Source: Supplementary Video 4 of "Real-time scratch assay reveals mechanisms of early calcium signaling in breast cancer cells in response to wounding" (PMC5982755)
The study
The authors scratch confluent monolayers of human breast cells with a motor-driven, blunt glass pipette while imaging them by confocal microscopy, and test what internal and external calcium contribute to any calcium response.

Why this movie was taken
It is one of the calcium-source treatments. MCF-7 human breast cancer cells were loaded with the dye Fluo-4 (green, brighter when intracellular calcium rises) and put in medium without calcium, with 100 µM EGTA to bind what remains. Left panel: Fluo-4. Right panel: transmitted light (DIC) view of the same field; the large dark shape is the glass pipette, which is moved along X to make the scratch. 10x objective, 200 frames, 2 s apart; the printed clock runs from 00:00 to 06:38 (min:sec, although labelled sec). Scale bars 200 µm.

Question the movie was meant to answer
Without external calcium, does intracellular calcium change after a scratch, and if so where, when and for how long?

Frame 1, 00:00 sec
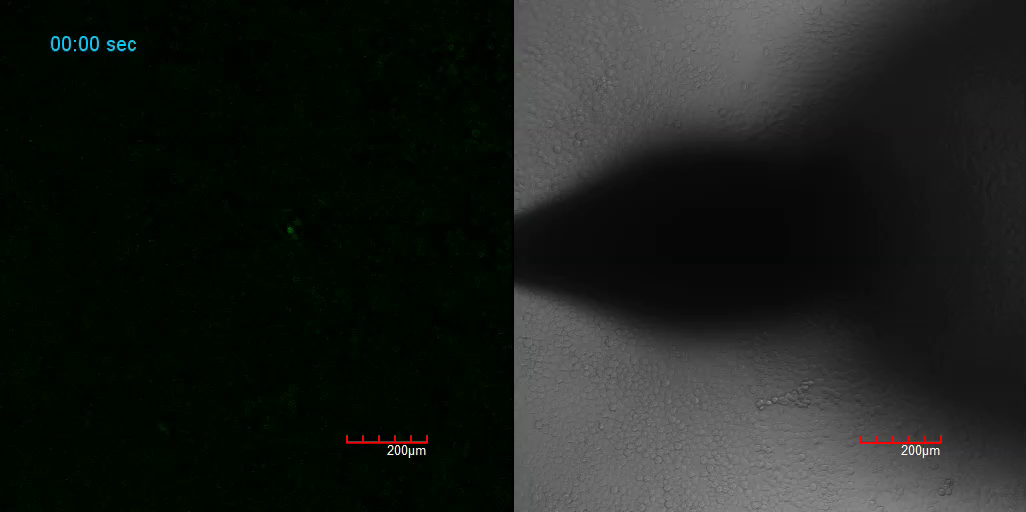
MCF-7 cells, an epithelial breast cancer line, form a confluent sheet here, its tightly packed cobblestone outlines visible in DIC wherever the pipette's shadow does not fall. Such cells normally hold cytosolic calcium near 100 nM: pumps in the plasma membrane and the endoplasmic reticulum (SERCA) keep it thousands of times below a typical external level and well below that of the ER store. In other epithelia, wounding raises calcium by two routes: entry through torn membranes or channels, and store release, often when ATP spilled from broken cells activates P2Y receptors and IP3 opens ER channels in neighbours. Calcium-free medium with EGTA should largely remove the entry route, so any rise after the scratch would point to internal stores, provided these have not run down. EGTA may also loosen cadherin junctions, which need external calcium.

The sheet is now at rest. Fluo-4 is almost dark throughout, consistent with low cytosolic calcium, and only one or a few cells near the centre glow, perhaps through spontaneous release, damage or uneven dye loading. The pipette is already over the sheet, but no cleared track is visible; its shadow hides the cells beneath, so contact cannot be judged.

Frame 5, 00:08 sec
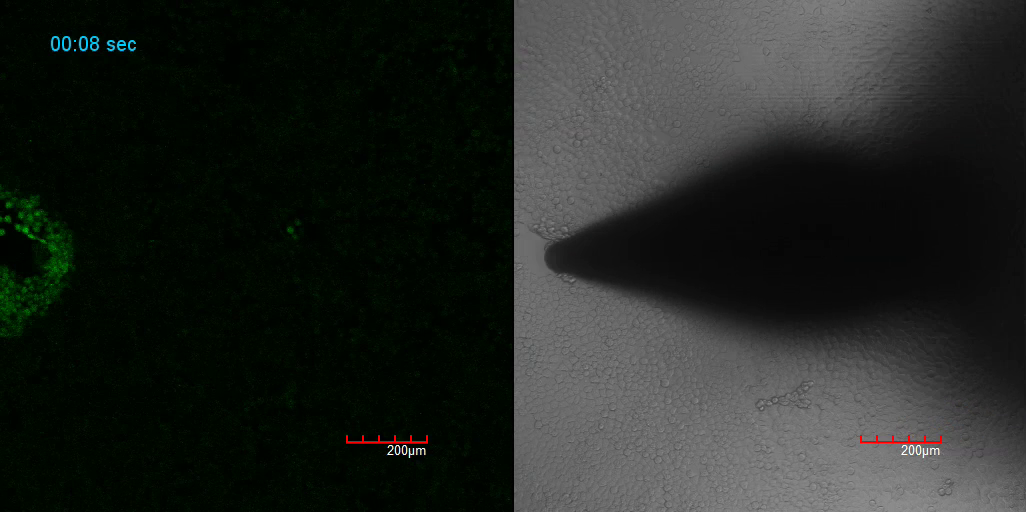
MCF-7 cells beside the fresh wound raise their calcium within seconds despite EGTA, so release from internal stores is probably the main source. The pipette tip enters the field and tears cells away, leaving bare substrate behind it and rounded, loosened cells piled along the margins. Fluo-4 first brightens at the field edge at 00:04, then forms a halo several cells deep around the dark wound. The halo leads the tip by about 100 µm and spreads sideways at very roughly 20–30 µm/s, so it includes cells that still look intact.

That reach suggests a signal passed between cells, perhaps ATP from broken cells or IP3 through gap junctions, though the sheet's stretching ahead of the tip could contribute. Cells right at the edge may instead be leaking through torn membranes. More distant cells stay dark, apart from the small central cluster that glowed before wounding. Still-loaded stores would favour this being the recording without thapsigargin, but do not prove it.

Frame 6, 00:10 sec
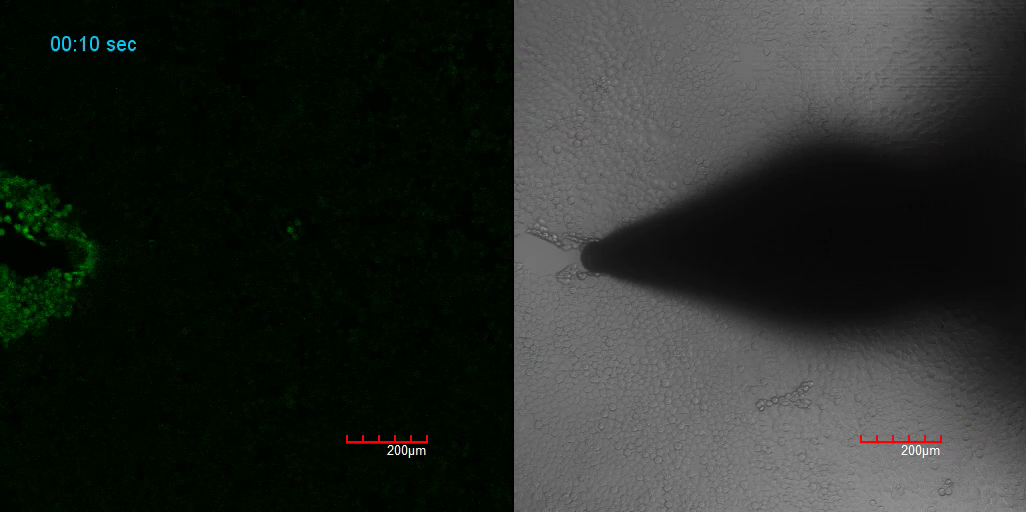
MCF-7 cells keep raising calcium outward from the wound after the tip has passed, which suggests a chemical signal travelling through the sheet more than direct stretch. The tip tears about 90 µm further (roughly 45 µm/s), while the Fluo-4 front ahead of it advances only about 60 µm. Its lead, measured from the tip's rounded end, shrinks from about 100 to 75 µm and the forward rim thins. Flank cells have had longer to receive a signal, and their bright band now reaches about 150 µm on either side.

Sideways spread is slowing, to about 15 µm/s on one flank and 5 on the other, below my earlier estimate. Slowing fits a diffusing messenger such as ATP or IP3 weakening with distance, but cannot separate them. Cells torn loose hang in strands along the margins, and some rounded ones are very bright, perhaps from membrane damage that releases stored calcium. Early-responding flank cells show no clear decay, and distant cells remain dark.

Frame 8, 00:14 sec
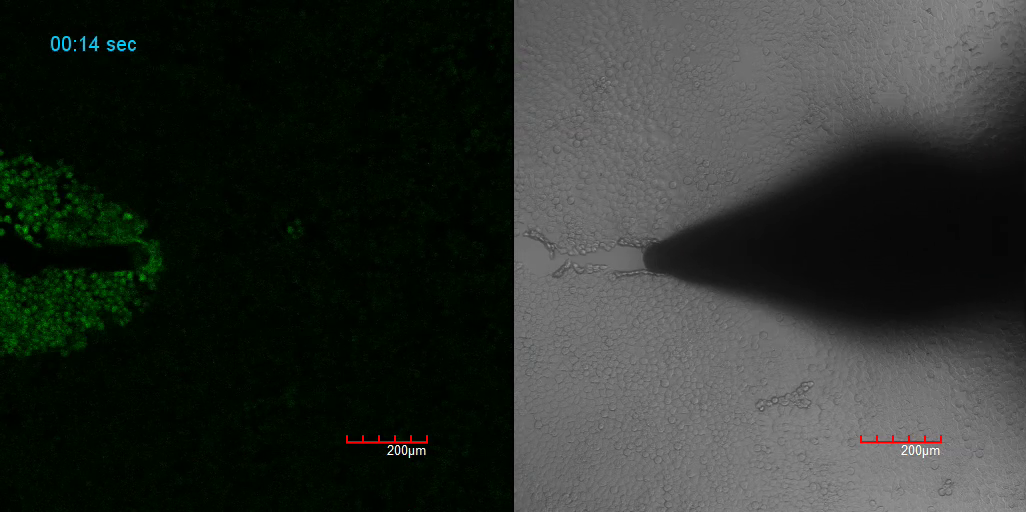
MCF-7 cells behind the moving tip keep passing on the calcium signal, and the Fluo-4 response now forms a wedge: broadest where the sheet was injured first, tapering toward the newest damage. The tip opens another 155 µm or so of bare track at about 40 µm/s, leaving loosened cells strung along both margins. Flank cells light up progressively farther out, to about 200 µm from each wound edge, at roughly 9–13 µm/s. This delay behind the tip fits ATP or IP3 spreading from each freshly injured stretch and releasing stored calcium, but does not tell them apart.

The forward rim now keeps pace with the tip, so its earlier lag was not sustained. My lead distances also included the tip's own footprint: only one or two layers of cells glow beyond it, perhaps pushed or stretched. Flank spread shows no clear further slowing. The wedge as a whole stays bright, so recovery is not yet evident, and distant cells remain dark.

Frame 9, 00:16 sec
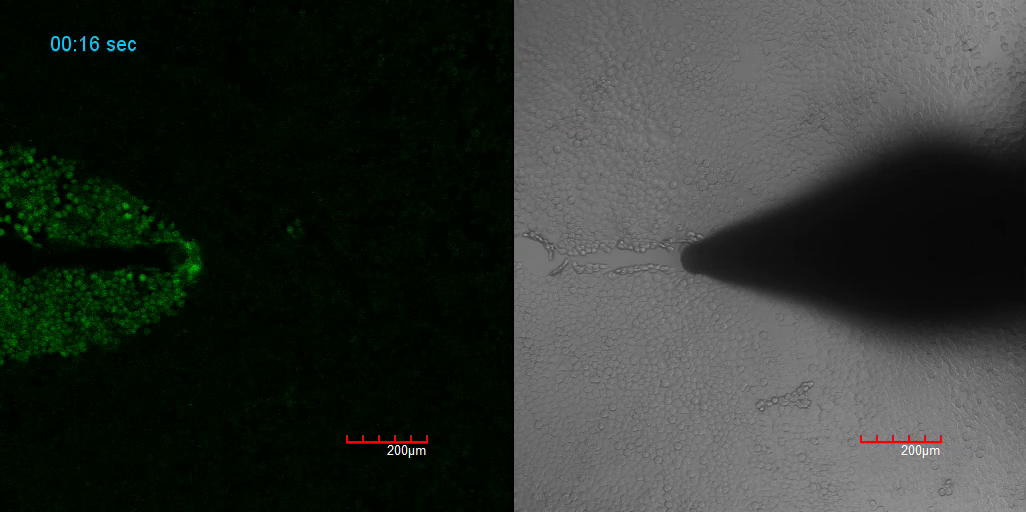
MCF-7 cells pass the signal sideways while the tip tears open new wound, and those left along the fresh margins are bright within about 2 s even with EGTA outside. The tip clears another 95 µm or so (about 47 µm/s), and the forward Fluo-4 front moves with it. A few cells packed against the tip look brightest of all, but that cap is a poor report of calcium: in a companion recording with the stores emptied and external calcium removed, a cap of similar reach and brightness rides on the tip and leaves dark cells behind it. Bunched, dye-filled cells probably make much of it, whereas the bright flanks here have no such counterpart.

Along the flanks, intact-looking cells keep joining at roughly 7–10 µm/s, reaching about 230 µm from the oldest wound edge. That is slightly slower than over the preceding 4 s (about 8–12 µm/s), as expected if ATP or IP3 thins out with distance, although one interval cannot exclude relay. The first responders remain bright, without clear recovery.

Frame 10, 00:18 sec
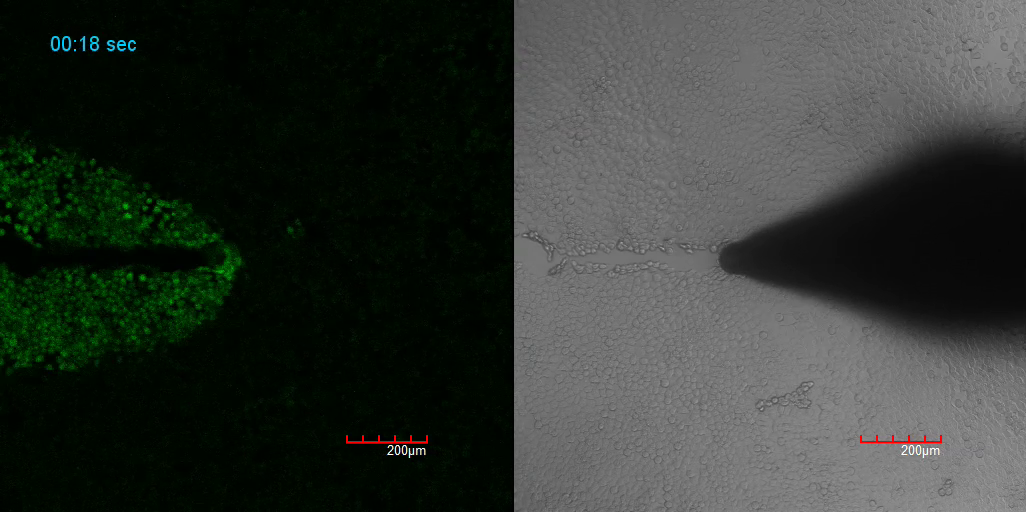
MCF-7 cells keep raising calcium beside each newly torn stretch, and none beyond the tip responds before the tip arrives. The tip clears about another 95 µm (roughly 47 µm/s) and the forward Fluo-4 front advances equally. Cells under the overhanging shaft stay dark, even though the central cluster remains visible beneath it, so the shaft is not hiding a signal that runs ahead. Local injury is therefore the likely trigger, although the glow packed round the tip itself may owe more to crowded dye than to calcium.

Behind the tip, the response recruits intact-looking cells to about 250–260 µm from the oldest wound edge, at roughly 8–11 µm/s, close to the previous interval's rate. That does not separate relay from ATP or IP3 diffusion. The responding zone is uneven: small dark patches lie among bright cells near one margin. Some show no obvious matching gap in DIC, so those cells may be poorly loaded, have lost dye, or lack responsive receptors or filled stores; others may be narrow spaces between cells.

The intense knot at the tip is now less prominent, perhaps because its cells were dragged or dispersed. Broader recovery is not evident.

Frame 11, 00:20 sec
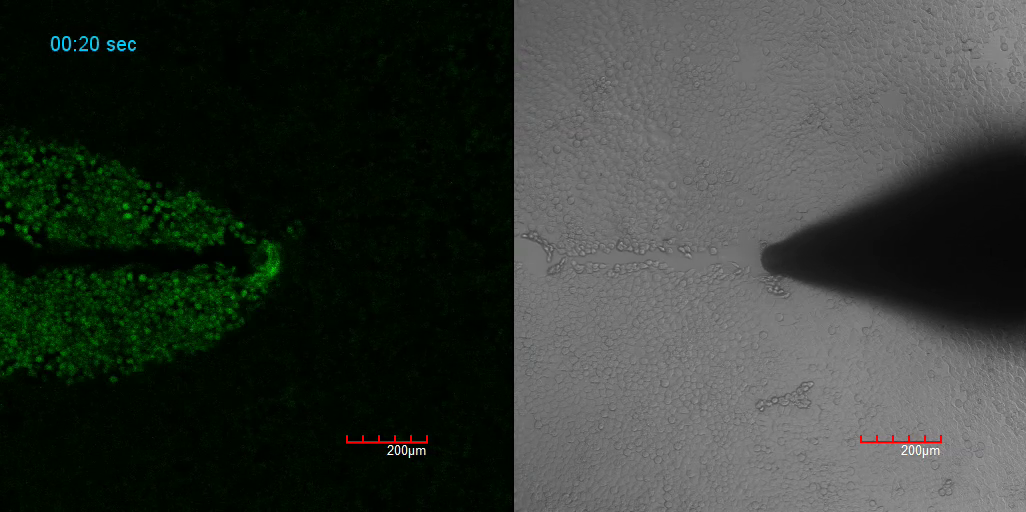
MCF-7 cells caught at the newest injury again form a bright Fluo-4 crescent around the tip's leading side, so the knot's fading at 00:18 was only brief. The tip now advances about 100 µm (roughly 50 µm/s) and the crescent advances with it, while cells ahead remain dark, so no signal outruns the injury. A crumpled clump of cells has peeled up beside the tip, showing that some cells are torn away together and carried along. Crowding of dye-filled cells could therefore make much of the crescent, and its brightness alone does not show how much calcium has risen there. EGTA may have weakened cell junctions, but some cohesion evidently remains.

Behind the tip, intact-looking flank cells keep joining at very roughly 8–10 µm/s, now to about 270 µm from the oldest wound edge. The wedge remains bright without clear recovery, as expected if stores are still releasing calcium or pumps have not yet caught up. The central cluster, now close to the front, has not clearly changed, and cells farther ahead remain dark.

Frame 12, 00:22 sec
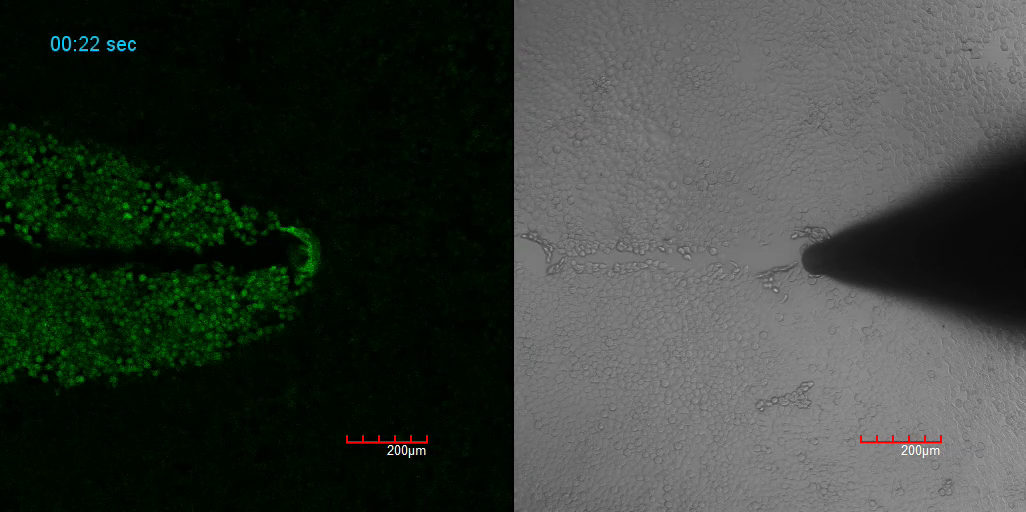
MCF-7 cells caught by the tip are now being peeled up as a folded sheet, and these displaced cells carry the strongest Fluo-4 signal. The tip clears about another 95 µm and the bright arc advances about 100 µm. One arm of the arc coincides with a newly lifted clump in DIC, so crowding and folding of dye-filled cells probably add to a real calcium rise. The tip has reached the central cluster, which can no longer be told apart from this arm and was probably swept into it.

The clump seen at 00:20 is left behind, part of it drawn into a strand still joined end to end, so some cell–cell adhesion survives EGTA.

Flank cells keep joining at roughly 7–9 µm/s, reaching about 280 µm from the oldest wound edge. This may be slightly slower, but the difference is within measuring error. The wedge shows no clear recovery, and cells ahead of the arc stay dark.

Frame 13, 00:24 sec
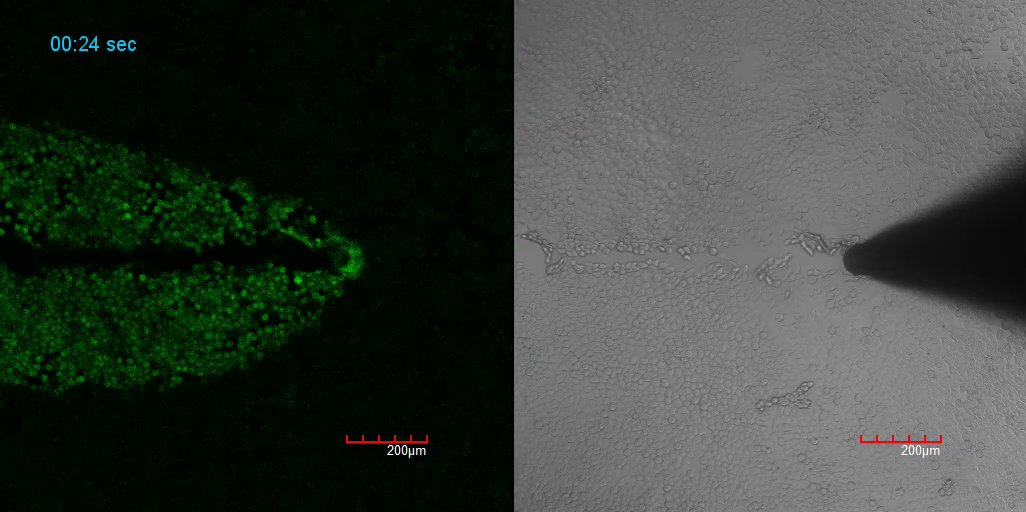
MCF-7 cells beside the oldest stretch of wound are still recruiting neighbours, but slowly and unevenly. Their Fluo-4 boundary moves out roughly 5–15 µm on either side (about 3–8 µm/s), while beside younger wound it still advances clearly faster. Slowing with distance fits ATP or IP3 becoming diluted or degraded, or a weakening relay, and one interval cannot separate these. The cells already recruited stay bright, with at most a slight dimming closest to the oldest wound.

The tip clears another 100 µm or so, and the bright cap packed around it moves equally, with no response ahead of it. The clump lifted at 00:22 has been left behind, still tethered to fresh cells at the tip; a bright Fluo-4 streak coincides with it. Across the track, a taut strand has become shorter and lumpier, probably because its cells rounded and recoiled once the tip's pull was released.

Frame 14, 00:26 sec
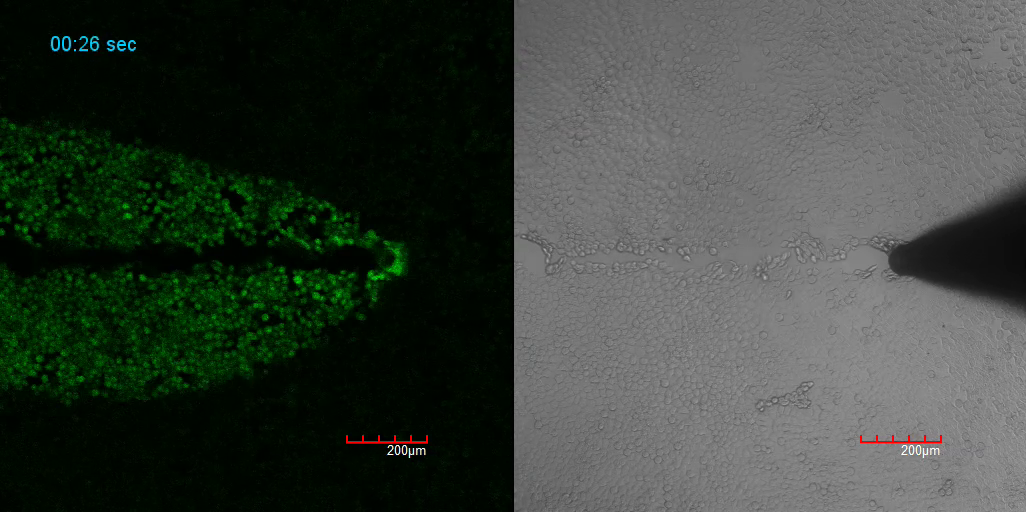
MCF-7 cells torn out of the sheet keep much of their bright signal after the tip lets go of them. The Fluo-4 streak seen at 00:24 dims by about 30% but stays where it was, and DIC shows its clump, now shorter and more bunched, lying at the edge of the track. The drop could come from relaxing of the stretched, crowded layer, dye leaking through torn membranes, or cells lifting out of the confocal plane, so it cannot be read as calcium recovery. A chain of cells still links the clump to freshly peeled cells at the tip, so some adhesion survives EGTA.

The tip clears another 110 µm or so (about 55 µm/s) with the bright cap keeping pace, and cells beyond it remain dark.

Beside the oldest wound, recruitment stays slow and uneven: one flank gains roughly 10–15 µm, the other only about 5 µm. Such unevenness might reflect patchy ATP release or cell responsiveness. Attached flank cells stay bright, without clear recovery.

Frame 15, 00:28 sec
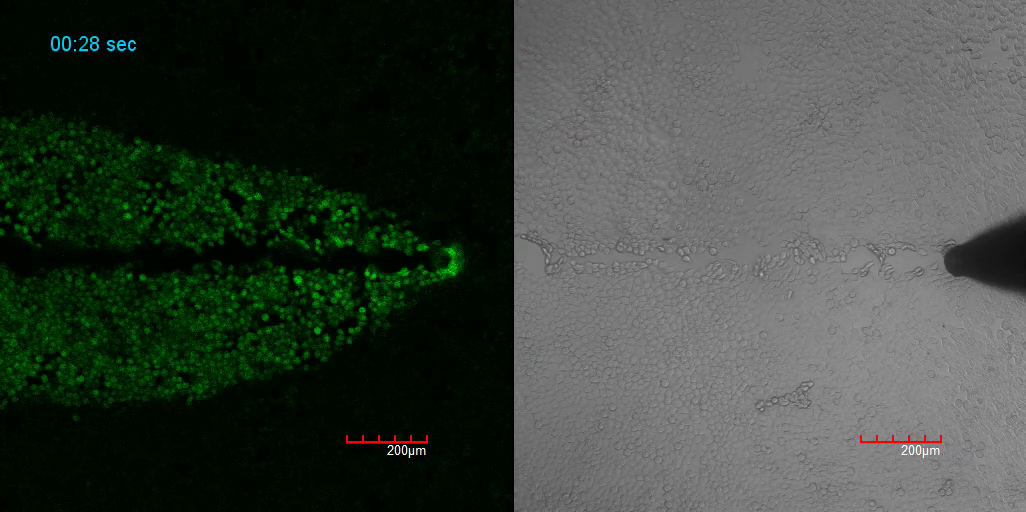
MCF-7 cells ahead of the tip still do not respond until it reaches them, even though the tip now moves faster. It clears about 135 µm in this interval (roughly 65–70 µm/s, up from about 55), and the bright cap around it advances equally. The slower signal seen along the flanks could hardly keep pace, so local injury remains the likely trigger at the front, while part of the cap's glow probably comes from crowded, dye-filled cells.

Just behind the tip, intact-looking cells are recruited quickly, at very roughly 20–30 µm/s beside the youngest wound. Beside the oldest wound the response gains only about 5–15 µm on one flank and 15–35 µm on the other. That contrast fits a messenger such as ATP or IP3 being strong near fresh injury and weakening with distance, although relay is not excluded.

The cells bunched at the tip at 00:26 have been shed as a branched strand across the track, without matching the cap's brightness; relief of crowding, dye loss or leaving focus could explain this. Attached cells closest to the oldest wound have dimmed by about a tenth from their peak, too little to call recovery.

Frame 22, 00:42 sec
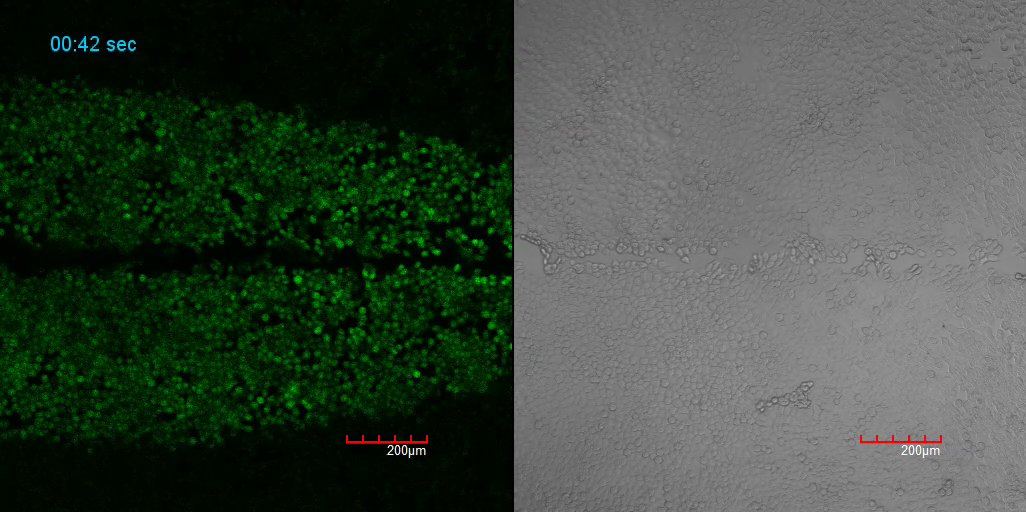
MCF-7 cells keep recruiting intact neighbours after the tip leaves view by 00:32, so the signal already spreading through the sheet needs no continued local contact. The responding wedge widens into a broad band: beside the youngest visible wound, Fluo-4 reaches about 200–300 µm some 12 s after injury, much as the oldest stretch did at a similar age.

Beside that oldest stretch the response now reaches about 400 µm per flank, and its spread has slowed to about 6 µm/s. Doubling the distance has taken about four times as long, as expected of a diffusing messenger. ATP carried through the medium is a good candidate: in other work ATP raises calcium in MCF-7 cells, apparently through P2U (now P2Y2) receptors (PMC2222689). IP3 passing between cells is not excluded by this recording.

Cells by the oldest wound have fallen to about three quarters of their peak while those by the youngest are still near theirs, the first sign of calcium being pumped back or out. The largest dark patches among the responders are not silent cells: DIC shows them as bare gaps in the sheet.

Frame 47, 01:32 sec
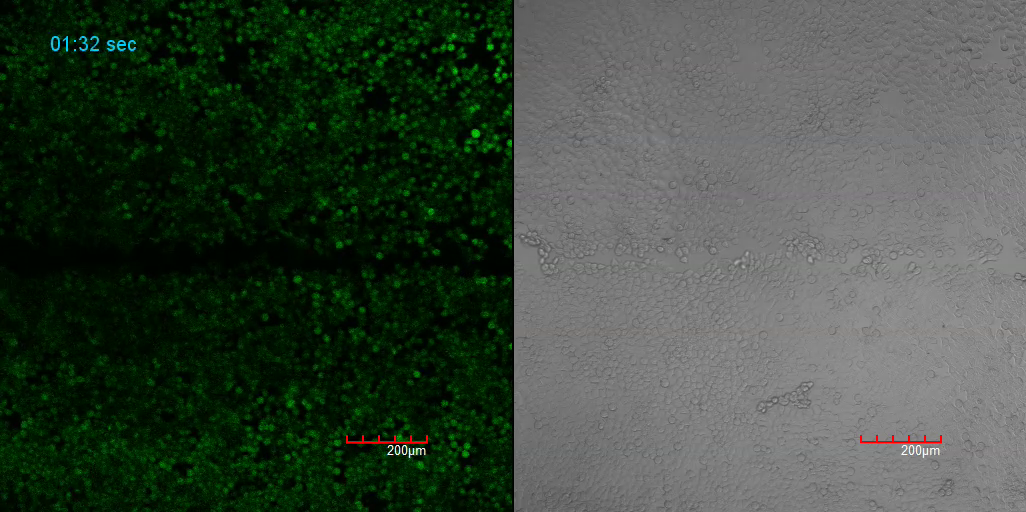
MCF-7 cells now show both halves of the response: calcium is still rising far from the wound while cells nearest it recover. Beside the oldest wound, the Fluo-4 front advances at roughly 4–6 µm/s and reaches the field limits, about 600 µm away, by around 01:16–01:24. This is close to diffusion scaling, perhaps slightly faster, so spreading ATP with some relay by responding cells remains plausible. So broad a response without external calcium strengthens the case for filled internal stores, and against thapsigargin treatment.

Dimming is clear by about 01:08, roughly a minute after injury, and starts beside the oldest wound, then extends outward. By 01:32 near-wound cells are darkest, while distant and later-injured regions stay brighter. That order favours real recovery over bleaching alone: SERCA probably refills stores while plasma-membrane pumps export calcium, and EGTA should prevent entry from sustaining the signal. Some scattered cells stay bright, perhaps damaged or slower to recover.

